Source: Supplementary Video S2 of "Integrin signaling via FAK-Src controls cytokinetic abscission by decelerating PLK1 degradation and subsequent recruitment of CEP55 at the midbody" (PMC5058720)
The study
The authors collect mitotic BJ cells (non-transformed, hTERT-immortalized human fibroblasts) by shake-off, re-seed them either on fibronectin or under conditions that prevent attachment, and ask how adhesion to extracellular matrix affects cytokinesis.

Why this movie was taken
It is the non-adherent condition, to be compared with a separate movie of a cell on fibronectin. One dividing cell is followed, with no drug treatment stated. The methods describe ultra-low attachment plates and complete medium with 0.005% agarose for non-adherent live imaging (the results text mentions Pluronic-coated plates). Transmitted light, phase contrast, 40x objective; no fluorescent marker, single panel. The cell is not anchored, so it may shift in the field. The printed clock runs from 00 to 3:20:00 (read as h:min:s) over 201 frames, about 1 min per frame; the methods state 2 min intervals for 5 h. Scale bar 20 µm.

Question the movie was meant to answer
How does cytokinesis proceed, and how far does it get, in a fibroblast kept without attachment to a substrate?

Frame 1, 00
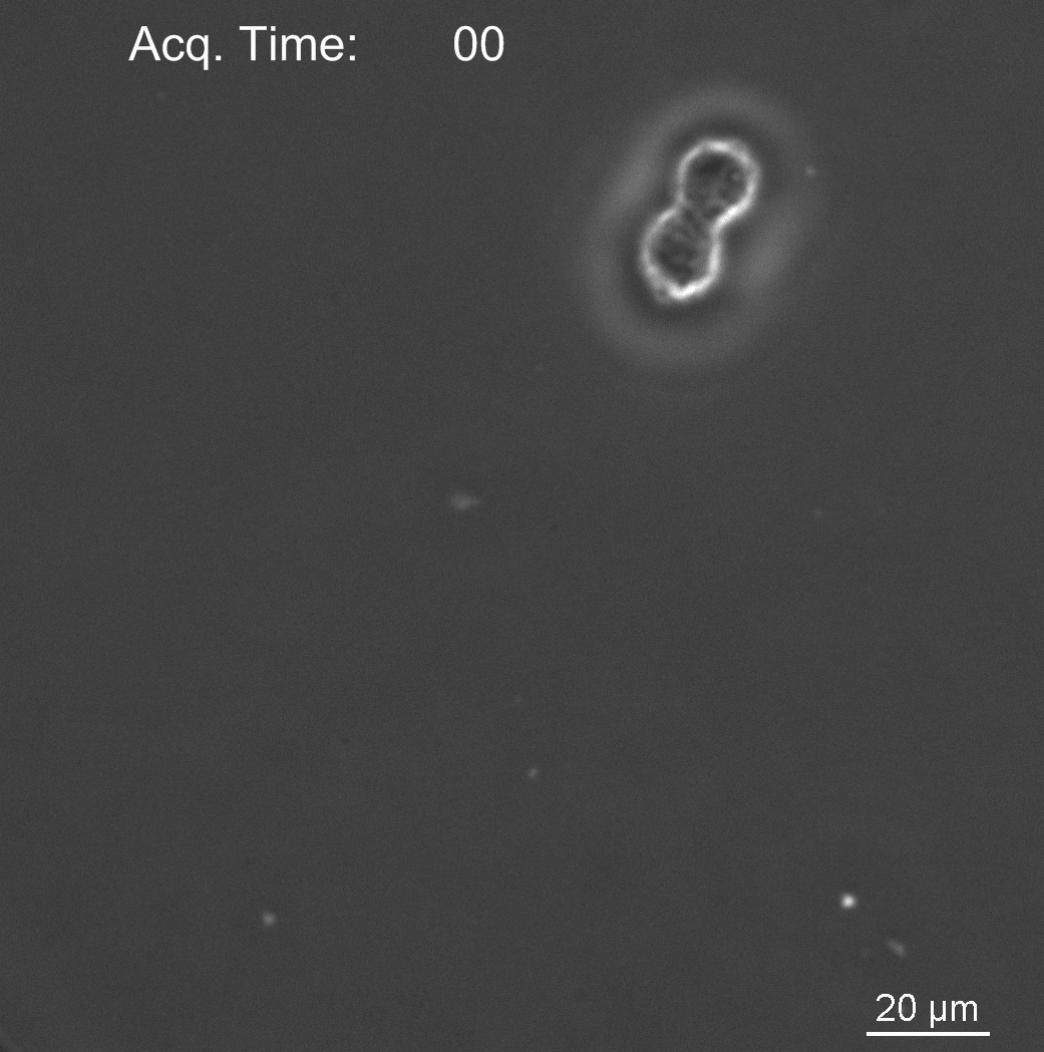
A BJ fibroblast is dividing with no substrate to hold, and it is already in mid-cytokinesis: a cleavage furrow has pinched it into two lobes, each about 12 to 13 µm across, joined by a neck about 7 to 8 µm wide. The furrow is therefore held in place without anchorage, although the cell could have begun it before it was re-seeded.

In animal cells generally, the anaphase spindle activates RhoA at the equator, which assembles a ring of actin and myosin II. The ring draws the membrane in until it compacts the spindle midzone into a thin intercellular bridge around the midbody. ESCRT-III then cuts that bridge, often an hour or more later. In adherent cells, integrins reattach the daughters to matrix, so they spread and crawl apart, pulling on the bridge. Here that traction should be missing, leaving the cell its ring, cortical tension and abscission machinery. The experiment asks which of the later steps these can complete alone.

Both lobes are round and smooth-edged, with no lamellipodia or retraction fibres, as expected of an unattached mitotic cortex. Granular cytoplasm appears continuous through the neck, so the daughters probably still share it. Chromosomes, ring and midzone cannot be identified without markers.

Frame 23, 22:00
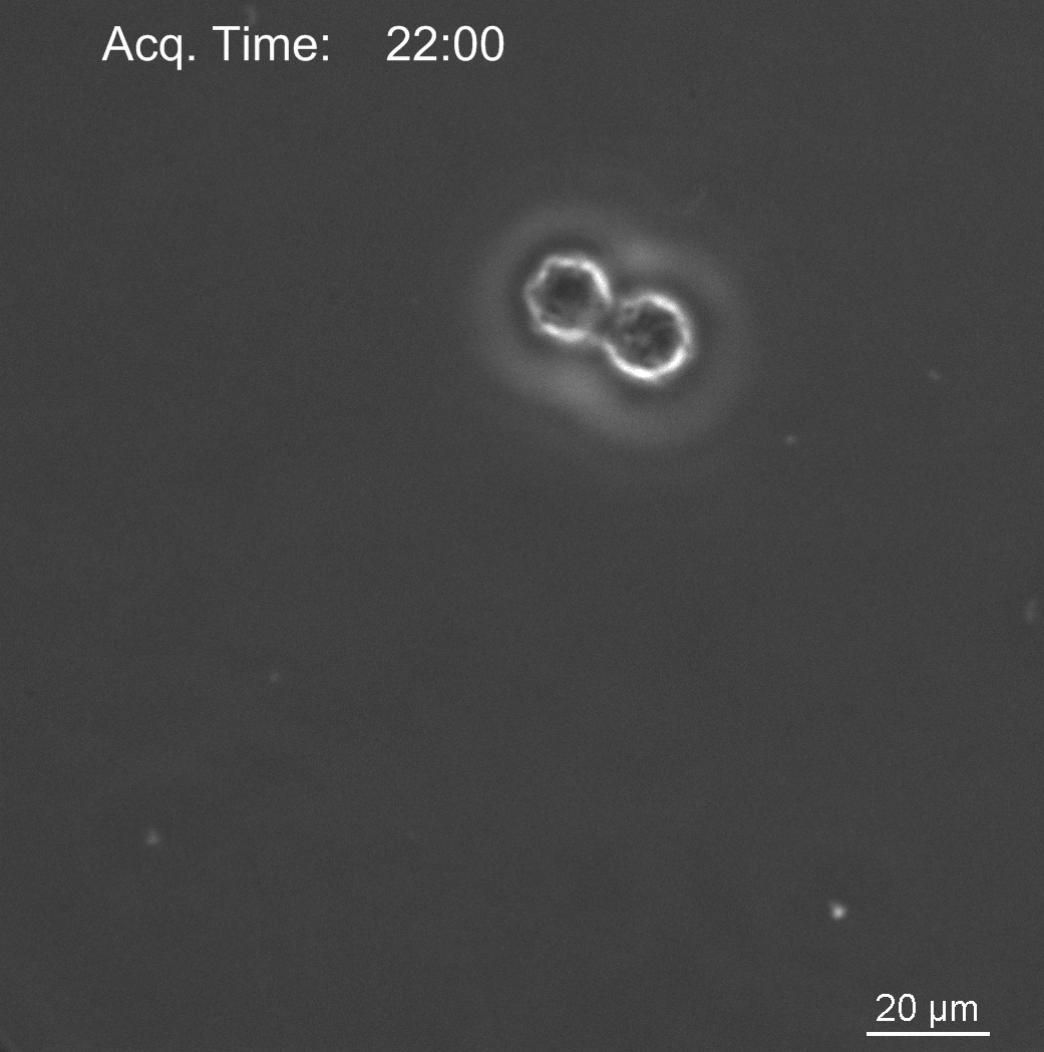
The contractile ring keeps closing without any substrate. The neck narrows from about 8 µm in the first 3 minutes to about 5.5 µm by 11 to 13 minutes, while the daughters' centres move from about 12.5 to 14 µm apart as each half rounds up. This early phase fits actomyosin constriction driven from within the cell. Closure then stops: the neck wavers between about 5.5 and 7 µm up to 22 minutes, with no further trend.

The plateau probably means the ring has met the compacted midzone. In other work on suspended BJ cells, the midbody proteins Aurora B and MKLP1 sit at the bridge in more than 95% of cells after an hour (PMC5823655), but phase contrast cannot show either structure here, and the visible neck is still far wider than a finished bridge.

The daughters are nearly spherical and tumble and drift as a pair, so a link persists. Neither spreads, and no long bridge is drawn out, as expected without traction. One small bleb appears at an outer pole at 20 minutes and is gone a minute later. Closure of the furrow is not abscission: whether the cytoplasm is still shared can no longer be judged here.

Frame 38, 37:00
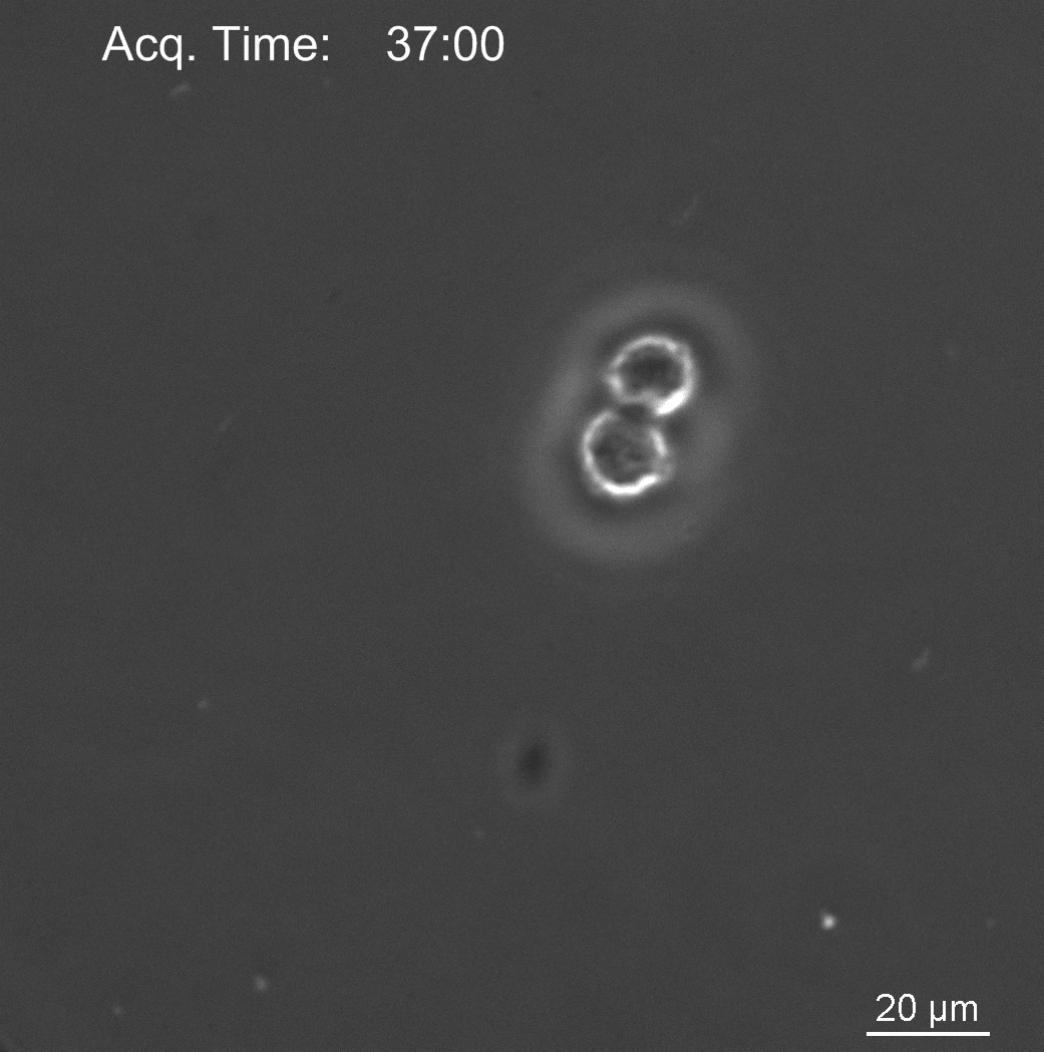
The daughters stay linked in a nearly unchanged state, so after its quick closure the furrow has stalled or entered a slow phase. They swing through roughly a quarter turn while their centres stay about 14 to 15 µm apart, behaving as one tethered body. The turning is probably passive drift in the medium, since neither daughter gains a foothold.

The neck shows no lasting change. Its apparent width flickers between about 5.5 and 7.5 µm from minute to minute, and the dark band seen around 29 to 32 minutes lies within that range. The turning pair may simply be showing its connection from different angles, so this is not evidence of relaxation. A midbody could lie inside such a neck, but nothing in an unlabelled movie confirms it.

The cortex is not quiet. One daughter turns briefly pointed at 26 minutes, and corners and small bumps come and go beside the furrow and at the outer poles from 31 to 37 minutes, probably from uneven actomyosin contraction or small blebs. Neither abscission nor regression is visible, and persistent rounding suggests cortical tension remains unopposed by spreading.

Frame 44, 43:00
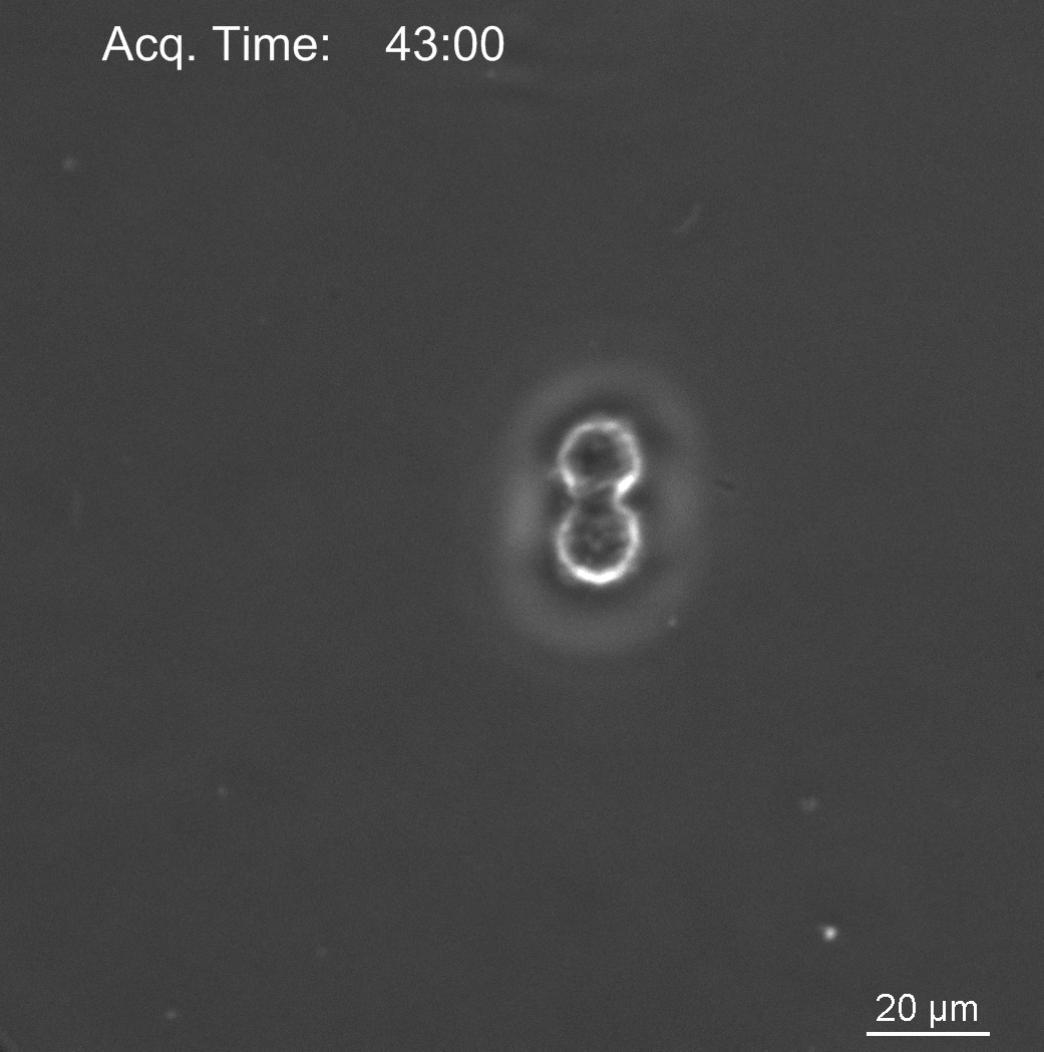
The daughters now show stronger cortical activity while cytokinesis itself makes no visible progress. Around 40 minutes one daughter bulges beside the furrow. By 42 its sister has pushed out a small pointed protrusion on the opposite side of the junction, and by 43 both have largely rounded up again. Swelling and recovery within a minute or two fits blebbing: myosin-generated pressure pushes membrane out where the cortex is weak, then actin rebuilds beneath it and pulls it back. The pointed one could instead be a brief actin-driven ruffle, finding nothing to grip.

The daughters' centres remain about 13 to 14 µm apart, and the junction looks about 7 µm wide at 43, favouring a broad neck over a drawn-out thin bridge. A faint line crossing it could be a cell boundary or an edge halo, so cytoplasmic continuity remains unresolved. Neither abscission nor sustained regression is visible.

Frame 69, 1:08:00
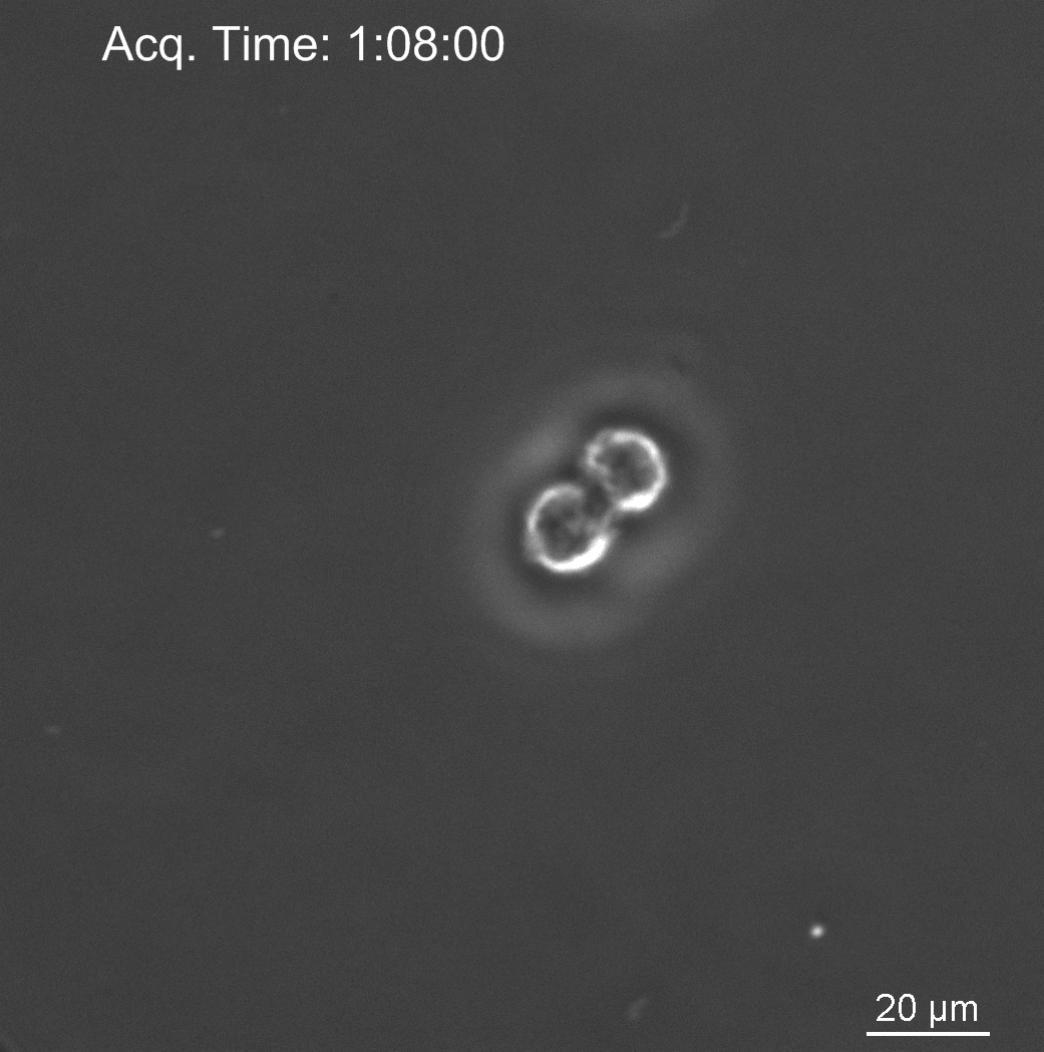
Cytokinesis stays paused: about an hour after the furrow's fast closure, the daughters have neither separated nor merged. Their centres remain about 14 µm apart, varying by less than 1 µm to either side, and both stay round. The pair swings sharply between 44 and 45 minutes and then rocks back and forth with little net turning, so a connection or tight surface contact still holds it.

The junction is narrower and darker at 47 to 50 minutes, about 5.5 to 6 µm against 7 µm at 43, but its apparent width then varies between about 5 and 7 µm as the pair moves. At 1:08 the rim of one daughter is interrupted where it faces its sister, which could mean a persisting cytoplasmic neck or simply a tilted view. The broad neck I favoured at 43 minutes is therefore not secure, and a short bridge remains possible.

Small corners and bumps come and go on the daughters, probably from continuing cortical actomyosin activity. With no substrate to pull on, this activity produces no spreading or drawn-out bridge, so whatever abscission needs has not been completed visibly.

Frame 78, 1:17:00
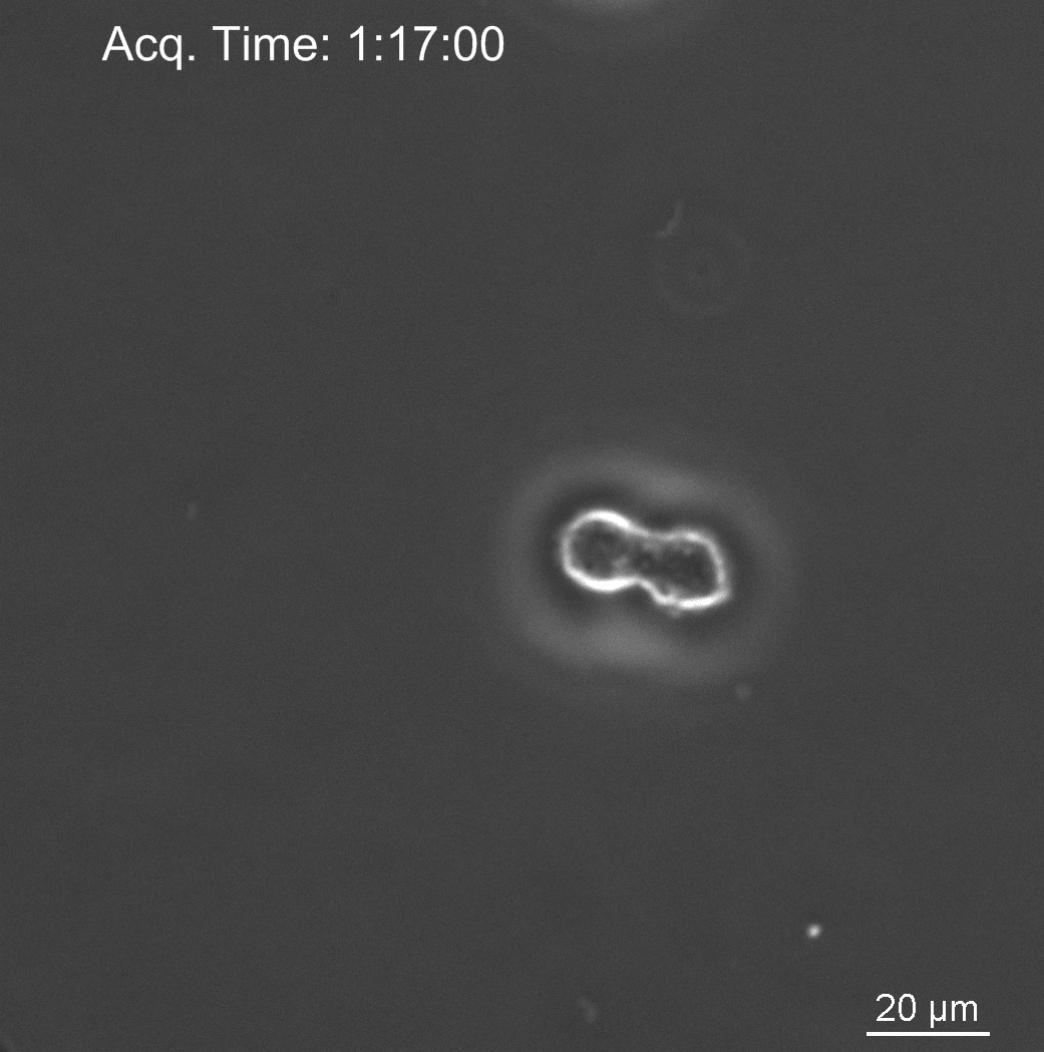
The neck widens gradually over this interval, from about 6 µm at 1:08 to just over 7 µm between 1:11 and 1:16 and nearly 8 µm at 1:17, more than half a daughter's width. At 1:17 the outline runs unbroken from one half to the other and granular cytoplasm appears to fill the neck, the best evidence so far that the halves still form one cell.

The centres remain about 14 µm apart for most of this time and 14.6 µm at 1:17, so end-on tilt explains the widening poorly, although the pair turns some 60 degrees overall and a flattened neck could be showing its broad side. Alternatively, the furrow is relaxing, probably because ring tension no longer balances cortical tension and pressure from the two halves. A wide neck shows that constriction is incomplete. It does not show that no midbody formed, since midzone material could sit inside it unseen.

One daughter comes to a point at 1:13, and its sister becomes angular with small bumps at 1:16 and 1:17, suggesting uneven cortical contraction or blebbing. The halves are not merging into one sphere, and no abscission is visible.

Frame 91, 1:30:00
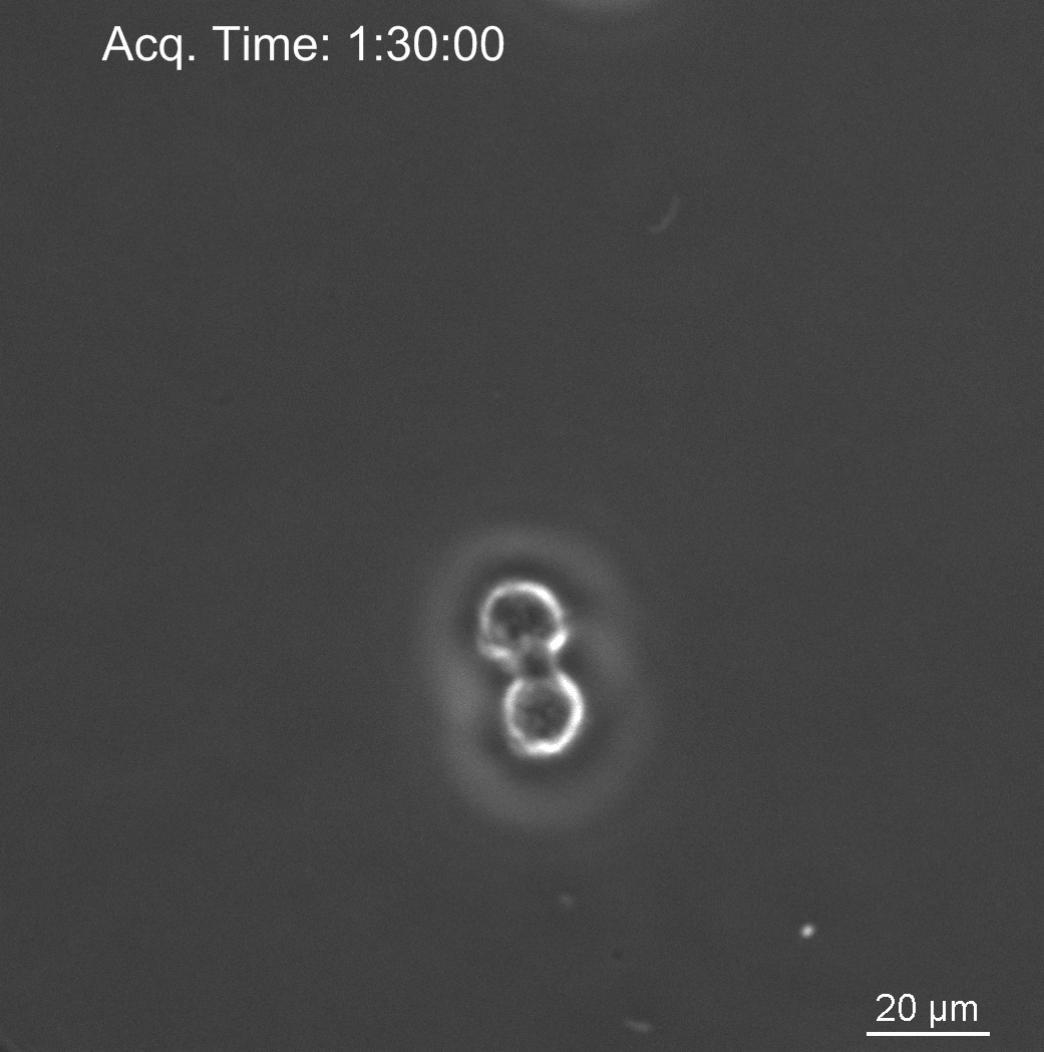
The furrow neither completes abscission nor regresses steadily. By 1:19 the wide neck of 1:17 has given way to two round daughters meeting at a narrow junction. A broader connection reappears at 1:26, the daughters sit snugly together at 1:28, and at 1:30 a short neck, roughly 5 µm across, separates them. My 1:17 suggestion of a relaxing furrow is therefore not borne out as a lasting change.

The recurring neck supports a persistent physical link rather than mere surface contact, although phase contrast cannot show whether cytoplasm still flows through it. Tilt of the turning pair probably explains part of the variation. The neck could also flex or briefly widen as cortical actomyosin contracts unevenly; small bumps on the daughters and bulges beside the junction at 1:30 fit that activity.

The centres are about 15 µm apart at 1:30, slightly more than before, but the daughters remain rounded and show no sustained separation. Without substrate traction, nothing visibly draws this link into a long, thin bridge.

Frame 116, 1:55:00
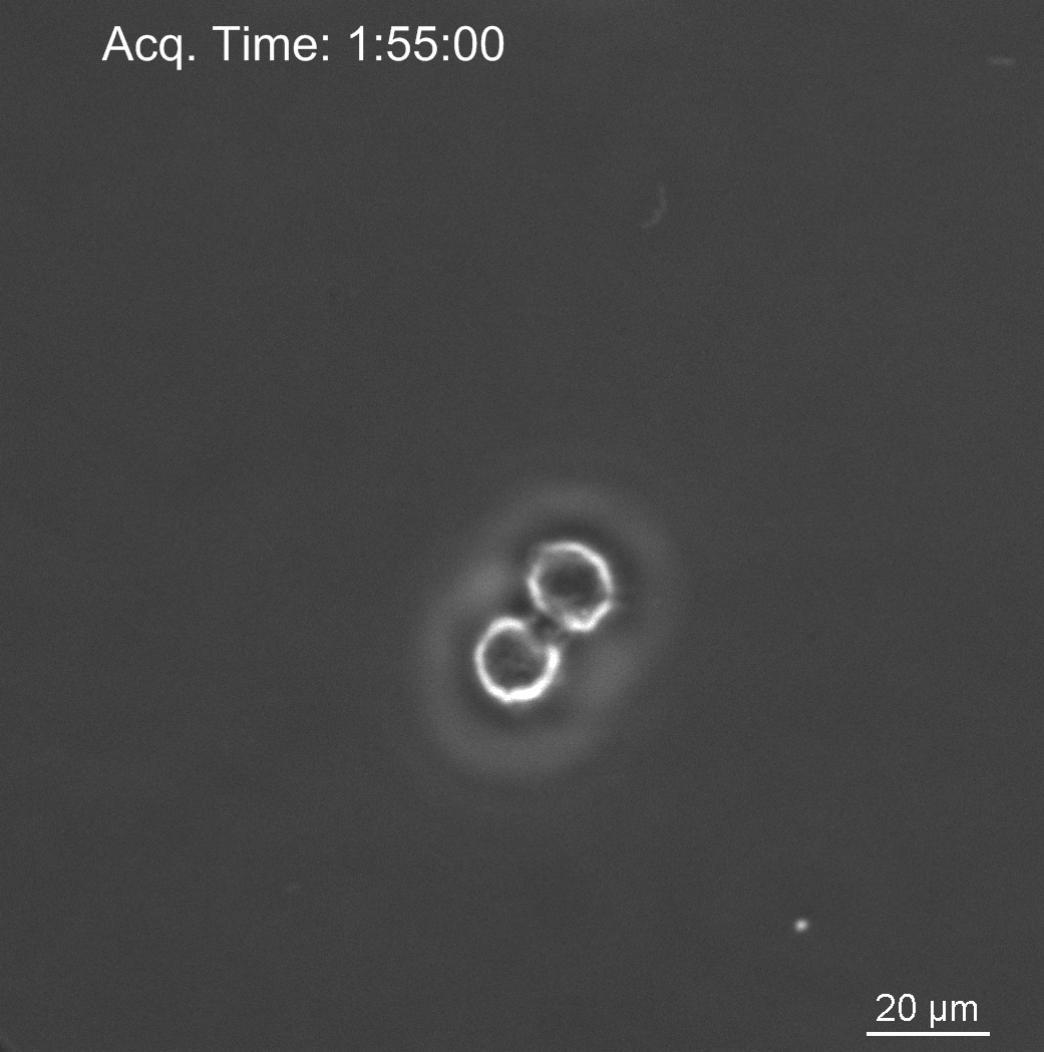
Cytokinesis holds at the same late stage: nearly two hours into the recording, the furrow remains deeply ingressed but the daughters have neither parted nor merged. The bulges beside the junction at 1:30 are gone by 1:34, but the cortex does not settle. Small blebs or bumps appear at outer poles at 1:37 and 1:39, and projections appear close to the junction at 1:40, 1:50 and 1:54, each drawn back within a minute or two. The centres vary only between about 14 and 16 µm apart.

The link survives movement. The neck stays close to 6 µm wide for most of this time. The pair's axis turns by about a quarter turn between 1:51 and 1:55 without the daughters coming apart, and afterwards a short neck, roughly 4 to 5 µm across, is visible between them. One daughter's rim is interrupted where it meets this neck, suggesting but not proving continuous cytoplasm.

Probably the furrow is stabilised while abscission is delayed or blocked. In other work, suspended BJ cells bring CEP55 to the midbody but fail to recruit ALIX, and with it ESCRT-III (PMC6702736). That favours missing integrin signals, but missing traction could also leave the neck short and thick, and this movie cannot separate the two.

